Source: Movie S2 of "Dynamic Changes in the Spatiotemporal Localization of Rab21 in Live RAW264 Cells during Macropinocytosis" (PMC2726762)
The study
The authors express fluorescent protein-fused Rab21 in live mouse RAW264 macrophages and film it during macropinocytosis, the uptake of fluid in large vacuoles (0.2–5 µm) that form when cup-shaped membrane ruffles close. In most of their experiments macropinocytosis is enhanced with the growth factor M-CSF.

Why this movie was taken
Macrophages also carry out macropinocytosis without added growth factor, so here the cells were filmed without M-CSF. They express wild-type GFP-Rab21 after electroporation. The two panels show the same field: phase contrast on the left (cell shape, ruffles, vacuoles), and on the right wide-field fluorescence in greyscale, taken to be GFP-Rab21 (brighter means more of the protein). The Methods give 10 s between images for the time-lapse movies. No clock or scale bar is visible in the frames supplied; the opening frame carries a title caption.

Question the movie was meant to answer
In cells without M-CSF, where is GFP-Rab21 over time, and how does its distribution relate to any ruffles and macropinosomes seen in phase contrast?

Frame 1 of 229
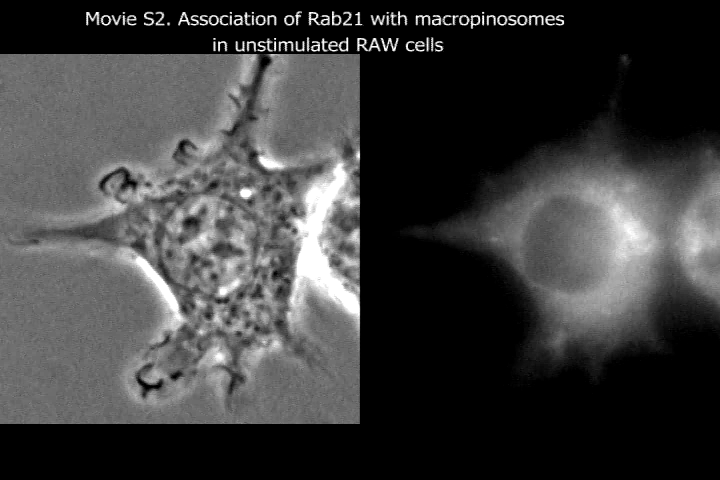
This RAW264 macrophage is already ruffling without added M-CSF, so its basal actin machinery is folding the plasma membrane on its own. Curved, phase-dark ruffles stand at the margin beside the long tapered process and on a broad lobe on the far side of the cell body, where one bends into a C-shape. Such ruffles can close into cups and pinch off fluid-filled macropinosomes, although many collapse without sealing, and a single frame cannot tell which these will do.

Rab21 is a small GTPase of the early endocytic pathway. In general, Rabs cycle between a GDP-bound form held soluble in the cytosol and a GTP-bound form that sits on membranes and recruits effectors. The movie asks whether GFP-Rab21 gathers on the ruffle, the closing cup or the internalised vacuole, and for how long.

For now, GFP-Rab21 fills the cytoplasm as a haze and is much weaker over the nucleus. It is most concentrated beside the nucleus, on the side facing the neighbouring cell, probably on clustered endosomal or Golgi-region membranes, though cell thickness also adds to wide-field brightness there. A smaller patch stands at the base of the broad lobe. The ruffles show no clear enrichment, and no distinct Rab21-ringed vacuole is visible, so this serves as the baseline.

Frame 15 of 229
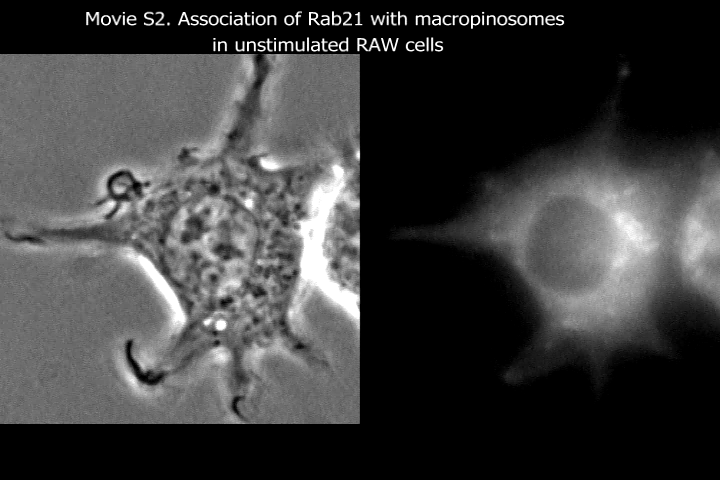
The macrophage keeps remodelling its ruffles without M-CSF, and one of them appears to try and fail to form a macropinosome. On the broad lobe, the C-shaped ruffle curls into a ring within one image step, about 10 s. A ring still sits at the base of a growing dark fold at the next step, then is lost as the fold lengthens into an open crescent, all within about 30 s. I see no vacuole leaving it, so the cup probably reopened or collapsed, although a small vacuole could have left focus. The ruffle beside the tapered process has closed to a more persistent ring, but phase contrast cannot show whether it has sealed.

At the lobe's base, phase-bright droplets appear and enlarge, possibly fluid-filled vacuoles from earlier uptake. The GFP-Rab21 patch there shifts inward with these droplets until it blends into the brighter perinuclear haze, so it probably marks a cluster of Rab21-positive early vacuoles or endosomes. No separate rim can be resolved on any droplet. Neither ring at the margin has a Rab21 rim; the slight signal at the lobe tip may simply reflect folded, thicker cytoplasm.

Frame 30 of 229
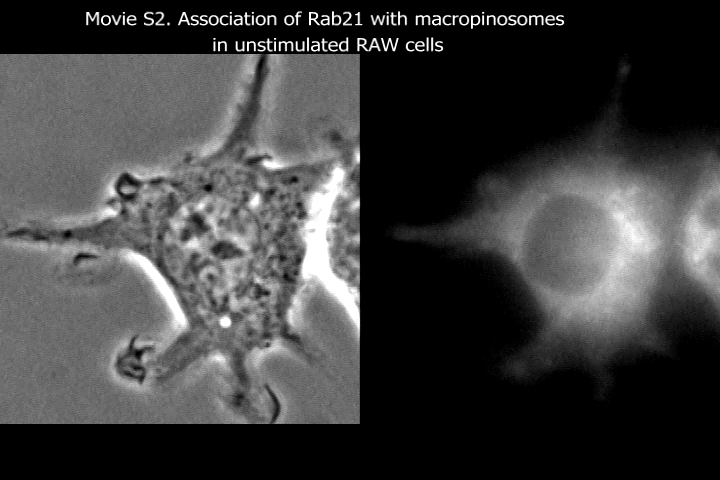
The macrophage keeps throwing up and dismantling cups on its own. On the broad lobe, the open crescent spreads into a thin, arched veil, with a small ring appearing at its base; then the whole structure buckles into crumpled folds, all within three image steps, about 30 s. I can follow no vacuole inward, so this looks like another uncompleted cup, probably as its actin support rearranges, although a small vacuole could be hidden under the folds. New ruffles build at the tip of the neighbouring short process and below the tapered one, so activity is shifting among several sites.

The ring beside the tapered process outlasts these, becoming smaller and tighter against the cell body, which favours closure without proving it. GFP-Rab21 now shows a faint local brightening there, possibly early recruitment, but thicker cytoplasm could explain it. The collapsing lobe shows no clear Rab21 rim.

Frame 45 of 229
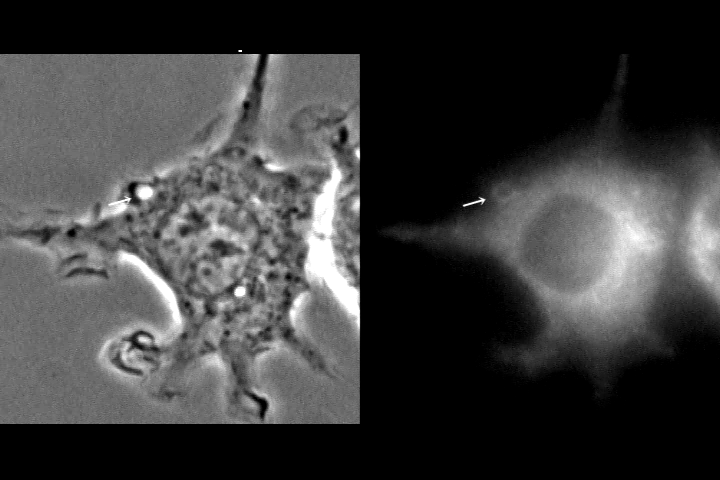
The macrophage now appears to complete a macropinosome without M-CSF. At the ring beside the tapered process, a phase-bright body appears just inside the dark rim, elongates along the margin, then rounds into a larger vacuole with a dark fold remaining on its outer side. Phase-bright contrast fits trapped fluid, which refracts less than cytoplasm, and the rounding suggests a sealed compartment, though only a fluid tracer would prove scission. This takes three image steps, about 30 s.

GFP-Rab21 now faintly outlines a small ring at this vacuole, where the authors place their arrow, so recruitment looks more likely than the thickness effect I raised earlier. It remains weak against the cytosolic pool.

The lobe's crumpled folds briefly curl into a cluster of loops and then reopen into curved ruffles, with no distinct Rab21 rim. The older bright droplet at the lobe's base moves toward the nucleus; a smaller one appears beside it and vanishes as it briefly elongates, possibly by fusion.

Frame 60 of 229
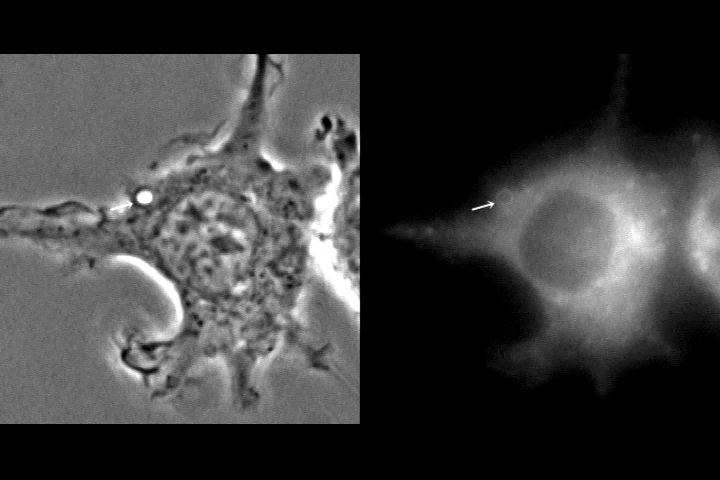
The new macropinosome persists as a compact round vacuole and keeps a Rab21 coat after its parent ruffle has largely subsided. Over three image steps, about 30 s, the dark fold on its outer side shrinks to a thin rim and the adjacent bright margin pocket disappears, strengthening the case for closure. GFP-Rab21 now makes a more distinct small ring that coincides with this vacuole, so local recruitment to its membrane is likely, though most of the protein still lies in the diffuse and perinuclear pools. The vacuole has moved inward only slightly.

Nearby ruffles show no matching Rab21 rim, although fresh veils spread along the tapered process and the adjacent margin while the lobe's loops collapse into folds. This suggests that Rab21 joins around closure rather than marking ruffling membrane generally.

The older bright vacuole beside the nucleus loses its sharp contrast in the final step, leaving at most a dim patch; it may have left focus, shrunk or fused.

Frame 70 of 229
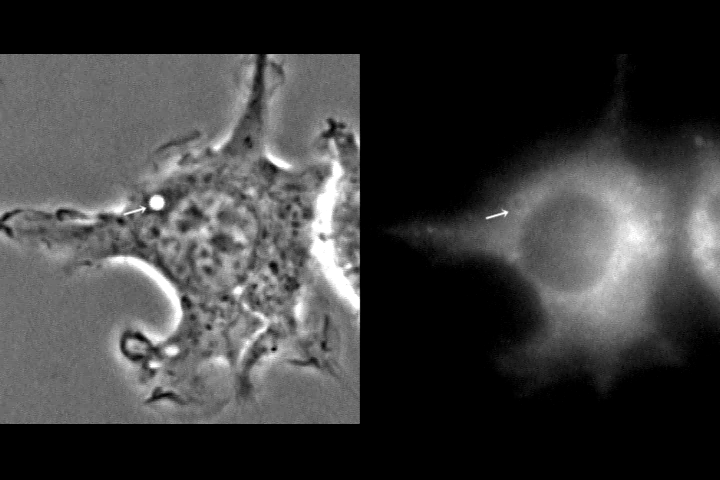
The macrophage carries its new macropinosome off the margin and toward the nucleus, as expected of a sealed compartment free to move. Over two image steps, about 20 s, the slightly oval vacuole rounds up and shifts inward, and cytoplasm now separates it from the edge. It barely changes size, so there is no clear sign yet of shrinkage or fusion. Probably the cortical actin around the cup has cleared, allowing transport on microtubules, though neither is labelled.

GFP-Rab21 still appears to outline the vacuole as a faint ring moving with it, but the ring stands out less against the brighter perinuclear pool, so I cannot tell whether the coat is thinning.

The lobe's folds curl into a tight ring, and one, then two phase-bright bodies appear at its base, possibly new vacuoles or pockets between folds. No distinct Rab21 rim marks them. A sinuous bright edge also appears between the short process and the nucleus, probably a surface fold.

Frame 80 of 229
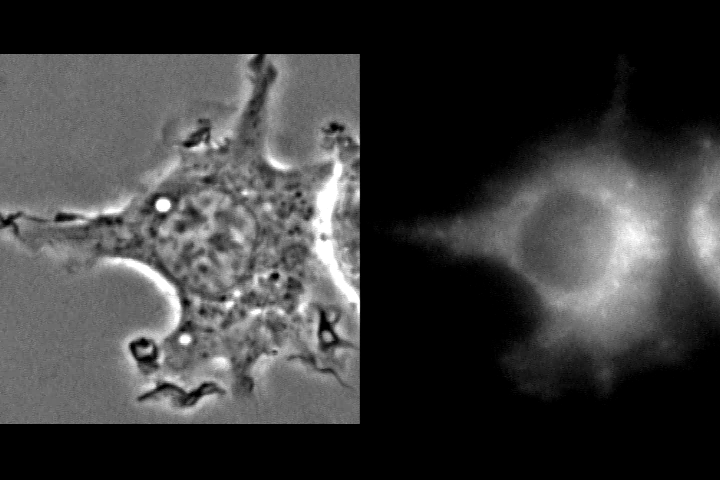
The macrophage appears to gain a second internal vacuole, and this one also takes on Rab21. Over two image steps, about 20 s, the larger of the two bright bodies at the base of the lobe's ring rounds up and separates from it toward the cell body, favouring a sealed macropinosome over a pocket between folds. GFP-Rab21 brightens around it and forms a faint, uneven rim with a darker centre on the vacuole, so recruitment is probable although the authors place no arrow there. The smaller body disappears, perhaps by fusion or collapse.

The first macropinosome stays round and similar in size as it creeps closer to the nucleus. Its Rab21 ring is still traceable at the first step, but by the second the darker lumen is flanked mainly by a brighter patch on one side, and the authors' arrow is gone. This fits Rab21 beginning to leave as the vacuole matures, but the neighbouring perinuclear signal could mask a remaining coat.

The lobe's ring tightens while wavy ruffles spread at its outer edge. New folds crumple beside a second tapered process, on the margin nearest the first vacuole. The sinuous edge bows outward and shifts toward the nucleus, consistent with a surface fold sweeping back.

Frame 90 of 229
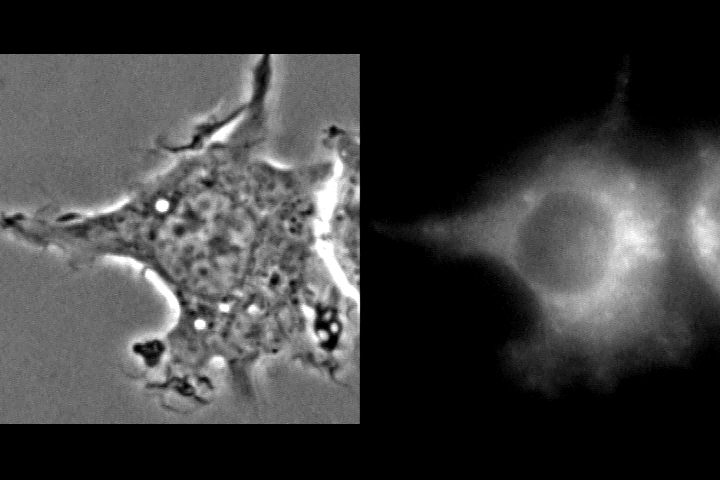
The macrophage now draws its second vacuole toward the nucleus, strengthening the case that it is a sealed macropinosome. Over two image steps, about 20 s, the vacuole moves slowly and then faster while keeping its size, which fits escape from cortical actin followed by motor-driven transport, though neither is labelled. GFP-Rab21 makes its clearest ring around this vacuole at the first step; by the second, only an arc on the side facing the lobe remains. The coat is therefore probably brief here, although brighter cytoplasm nearer the nucleus makes any rim harder to see.

The first macropinosome barely moves at the nuclear edge but has begun to shrink, losing about a tenth of its width. A GFP-Rab21 patch lies against its outer side: some Rab21 may remain on its membrane, or a Rab21-positive endosome may lie alongside.

The ring at the lobe's edge loses its open centre and collapses into a dense clump without visibly releasing a vacuole. On the side facing the neighbouring cell, another ruffle folds into loops enclosing bright pockets, and a long veil builds beside the second tapered process. The sinuous edge near the nucleus gives way to two compact bright bodies, either small vacuoles or remnants of the fold.

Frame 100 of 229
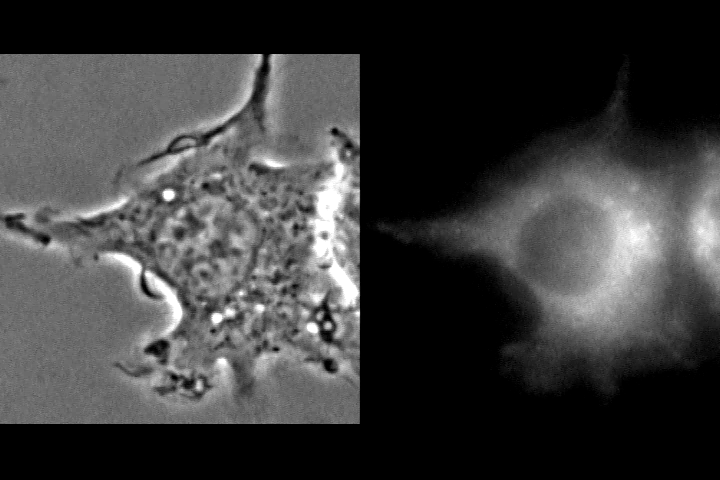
The macrophage brings its second vacuole up against one of the smaller bright bodies near the nucleus, while a third candidate macropinosome takes shape. Over two image steps, about 20 s, the second vacuole shifts sideways, then inward until the two nearly touch. They may be docking before fusion, but both are still distinguishable. Its Rab21 rim is no longer clear.

On the side facing the neighbouring cell, the dark looped ruffle shrinks in the second step and a pocket within it becomes a rounder bright body at its inner edge. This resembles the first vacuole's formation, though sealing is unproven. GFP-Rab21 is brighter in patches over these crowded folds and dims as they thin, so folded cytoplasm explains it as well as recruitment would.

The first macropinosome slides along the nuclear edge and keeps shrinking. It is now about a fifth narrower than 30 s ago, which for a sphere means it has lost about half its volume. In other macrophages such shrinkage follows the export of sodium and chloride, with water following [PMC9203271]. The Rab21 patch beside it fades into the haze, which again favours Rab21 leaving, although a passing endosome or focus change could explain it.

The long veil on the margin nearest this vacuole curls into a lens-shaped loop, a thin new fold rises along the concave margin near the lobe, and the lobe's clump shrinks. None carries clear Rab21 enrichment.

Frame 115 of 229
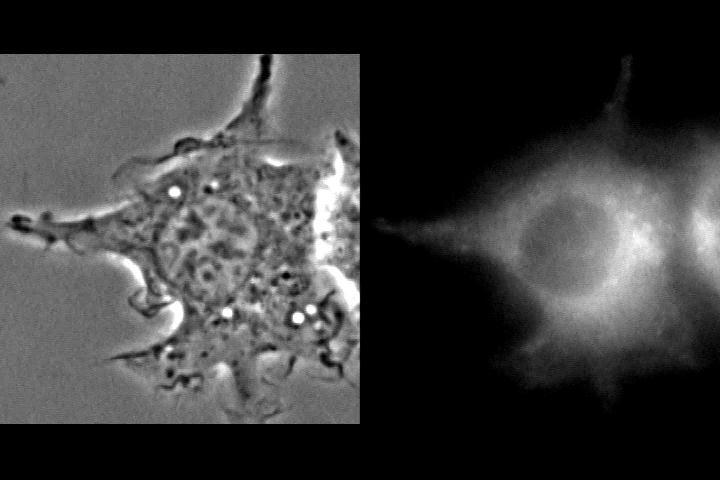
The macrophage now appears to seal its third macropinosome, and a smaller fourth vacuole follows from the same ruffle. Over three image steps, about 30 s, the bright body facing the neighbouring cell rounds up and pulls clear of the dark folds; a second body then emerges beside it. Both end inside the margin as the parent ruffle loosens into open folds, so one ruffle probably closed around two fluid pockets. Neither shows a clear GFP-Rab21 rim, though haze and their small size could hide a brief coat.

Near the nucleus, the second vacuole's small partner vanishes in the first step while the vacuole stays compact. This fits the docking suggested earlier ending in fusion, but shrinkage or focus loss is possible. The first macropinosome persists at the nuclear edge without a distinct Rab21 ring, and a smaller bright body appears nearby.

Meanwhile, the concave-margin fold curls into an angular loop and the lobe's clump flattens into a pointed fold. A faint Rab21 streak along the lobe may simply be folded, thicker cytoplasm.

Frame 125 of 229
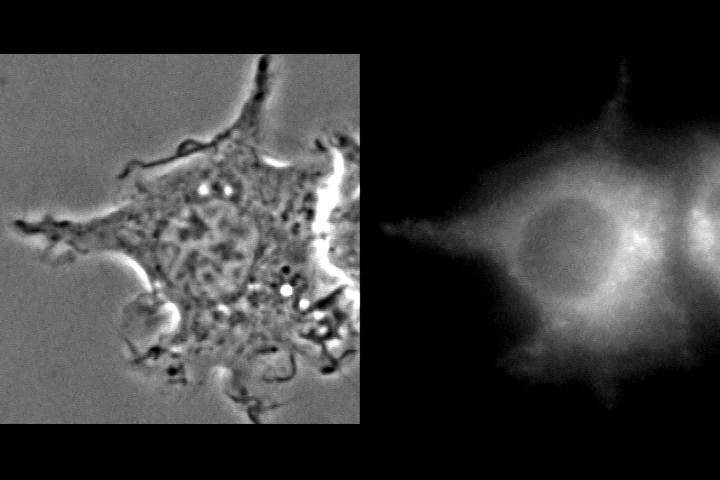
The macrophage now moves its macropinosomes at different rates. Over two image steps, about 20 s, the first slides along the nuclear edge toward the smaller bright body, mostly in the second step, and is slightly smaller as it nears it. This fits transport with continued loss of fluid, or a slight focus shift; the two remain separate, so fusion is not shown. The third vacuole runs inward in both steps at an unchanged size, covering more than its own diameter each time, while the fourth trails near the margin at less than half that speed. Behind them, new bright pockets form within the crumpling parent ruffle, but their closure is unproven. Near the nucleus, the second vacuole becomes small and dim in the second step, probably by shrinking, fusing or leaving focus.

GFP-Rab21 forms no clear rim on any of these, consistent with brief recruitment, though haze could hide a thin coat.

At the concave margin, the angular loop and the lobe's pointed fold give way to a broad, rounded veil across the bay. This may be a new cup, but it has no obvious Rab21 enrichment.

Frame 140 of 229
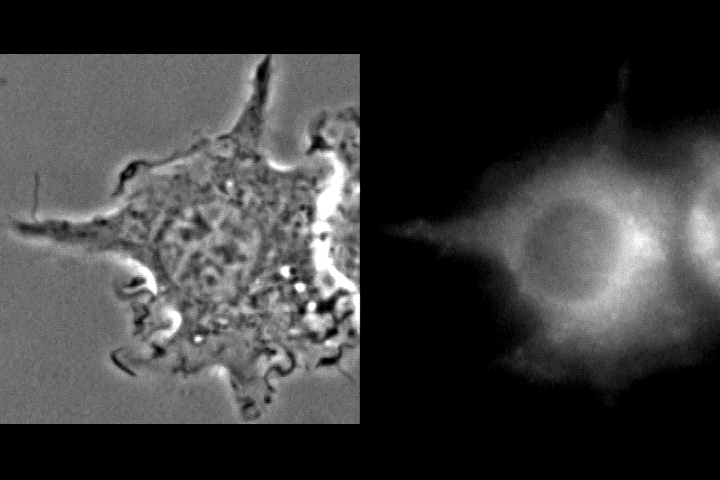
The macrophage is clearing old macropinosomes near the nucleus while the ruffle facing its neighbour supplies another. Over three image steps, about 30 s, the first macropinosome and its small companion dim together and disappear, leaving only a small bright body nearby at the end. They probably shrank, with fluid and membrane removed, though fusion or movement out of focus is possible. The second vacuole's remnant also vanishes below the nucleus.

The fourth vacuole catches up with the third, but they stay distinct, so fusion is not shown; the third ends slightly smaller. Behind them, a pocket in the looped ruffle rounds into a bright body, probably a fifth macropinosome. Another small vacuole appears near the lobe's base and drifts inward.

The bay's rounded veil crumples into separate folds without visibly releasing a vacuole, weakening my suggestion of a productive cup. GFP-Rab21 remains diffuse and perinuclear, with no clear rim on new or disappearing vacuoles, although haze could hide thin coats. That argues against lasting, strong recruitment.

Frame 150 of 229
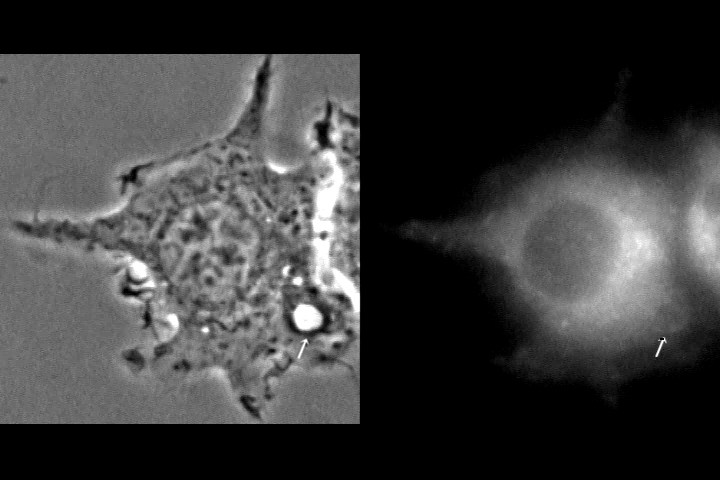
The macrophage now forms its largest macropinosome so far without M-CSF, at the looped ruffle facing its neighbour. In the first of two image steps, about 20 s in all, irregular fluid pockets become one lobed bright body against a thick dark fold. In the second, it rounds into a vacuole a little over a quarter as wide as the nucleus while the looped folds subside. Such rounding suggests that the cup has sealed and surface tension is evening out its membrane. The bright body I called a probable fifth macropinosome no longer appears separate, so it was either part of this closing cup or a small vacuole that fused with it.

The authors' arrow marks this vacuole from its lobed stage. GFP-Rab21 shows a faint arc along its outer side, consistent with recruitment around closure, but folds remain on that side and the arc is too weak to confirm it.

The third and fourth vacuoles stay separate, and the third dims and narrows, probably by shrinking. In the bay beside the tapered process, a bright, rounded pocket appears among the folds, its closure unproven.

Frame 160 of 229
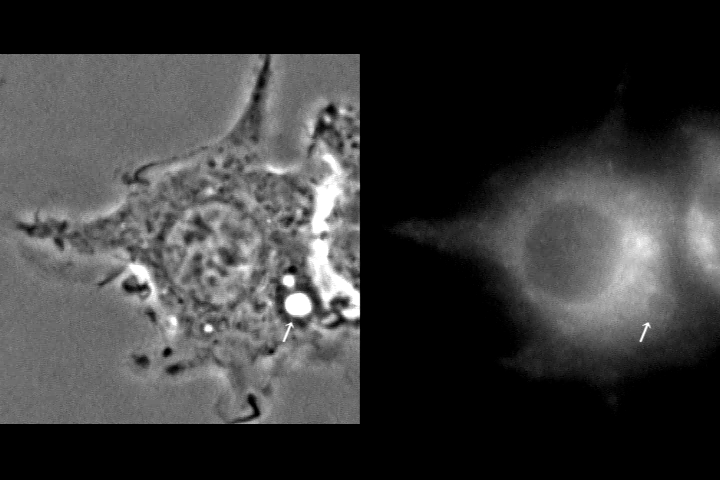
The macrophage now moves its largest macropinosome inward and appears to merge the two smaller ones ahead of it. Over two image steps, about 20 s, the large vacuole becomes almost perfectly circular, shrinks slightly and leaves its parent ruffle behind, strengthening the case for a sealed compartment rounded by membrane tension.

GFP-Rab21 now forms a faint ring around a darker interior beside the authors' arrow, at the position of this vacuole. The dark lumen could simply be fluid excluding cytosolic protein, but the rim favours weak recruitment after closure, as on the first macropinosome.

The third vacuole dwindles to a speck against the fourth, then only one round body remains, about a quarter wider than the fourth was, or roughly double its volume. Shrinkage of the third alone would not enlarge the survivor, so fusion is likely. The large vacuole closes in on this body without merging.

Beside the tapered process, the bay's rounded pocket flattens into an irregular bright margin without visibly releasing a vacuole, so that cup probably failed, while a broad, thin veil spreads nearby.

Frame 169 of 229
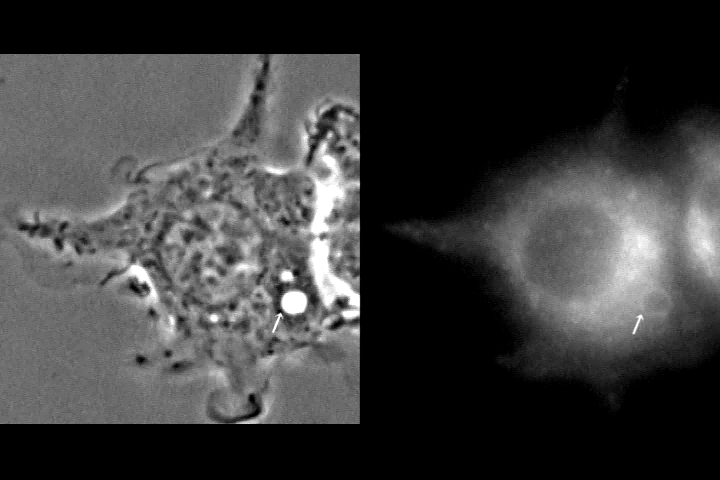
The macrophage now shows its clearest GFP-Rab21 coat yet on the largest macropinosome. Within one image step, about 10 s, the faint ring becomes a complete thin rim matching the vacuole's outline. The rim stands out even on the side facing the margin, where cytosolic signal is weaker, so fluid excluding cytosolic protein could explain the dark lumen but not the rim. Rab21 is therefore probably being recruited to the membrane after closure, although sharper focus could contribute. Most of the protein remains diffuse and perinuclear.

The vacuole moves slightly inward at almost the same size. The small vacuole ahead of it also moves inward but becomes slightly smaller; they remain separate, so fluid loss or a focus change fits better than fusion between them.

The short process neighbouring the lobe spreads a U-shaped ruffle around its tip, and a loop rises along the margin between the two tapered processes. Neither carries a distinct Rab21 rim, again favouring the sealed vacuole over ruffling membrane as Rab21's site.

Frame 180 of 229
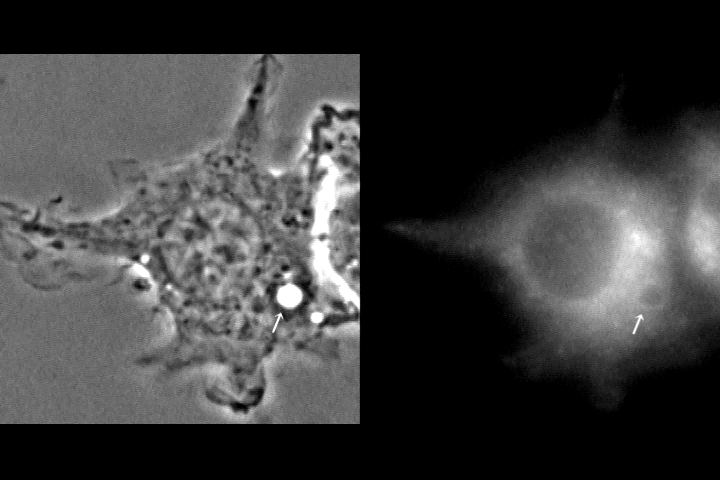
The macrophage keeps its largest macropinosome intact beside the nucleus while the same margin, facing the neighbouring cell, supplies another. Over three image steps, about 30 s, the large vacuole creeps slightly inward, then slows with almost no change in size. GFP-Rab21 still borders its dark lumen, but by the end the rim is less distinct. This may be early Rab21 loss, though a small focus change or the brighter perinuclear haze could produce the same fading.

The small vacuole ahead of it shrinks in the last two steps to a dim remnant lying against the large vacuole's inner edge. Fluid loss is likely; fusion is possible, but the large vacuole shows no visible gain.

At the margin, a vague bright body sharpens into a round vacuole by the second step and persists, so it is probably a new macropinosome. A faint GFP-Rab21 patch hugs its outer side, where a thick fold still lies, without forming a clear rim. Another small bright body appears in the bay, its closure unproven. The short process's U-shaped ruffle opens into a crescent, then crumples without visibly releasing a vacuole, and a veil spreads along the long tapered process.

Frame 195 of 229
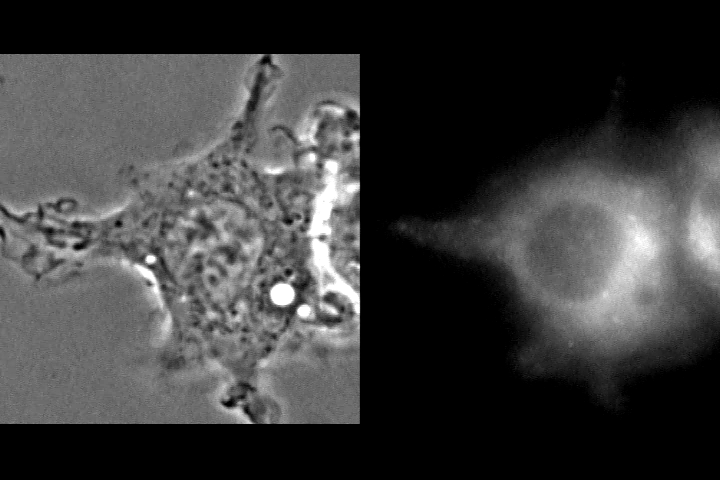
The macrophage appears to strip Rab21 from its largest macropinosome while the vacuole itself persists. Over three image steps, about 30 s, the vacuole moves slightly toward the nucleus and loses little size. Its GFP-Rab21 rim is reduced to a partial arc on the margin side at the first step, when the authors also drop their arrow, and is gone by the second. By the end its lumen is still visible as a dark disc in the cytosolic haze, without a distinct rim. Because the disc remains visible, Rab21 loss is more likely than the focus change or masking I considered earlier, though a thin coat could remain. Rab21 was probably released as the membrane matured, perhaps after GTP hydrolysis. The remnant of the small vacuole thins to a faint smear against the large one's inner edge.

The newest macropinosome follows inward from the margin, and the two large bodies stay distinct. Behind it, the ruffle curls into a loop around a bright pocket, perhaps another cup. The bay's bright body persists and shifts inward as the adjacent fold disappears, favouring closure. The short process's ruffle contracts into a clump without visibly releasing a vacuole. None shows a clear Rab21 rim.

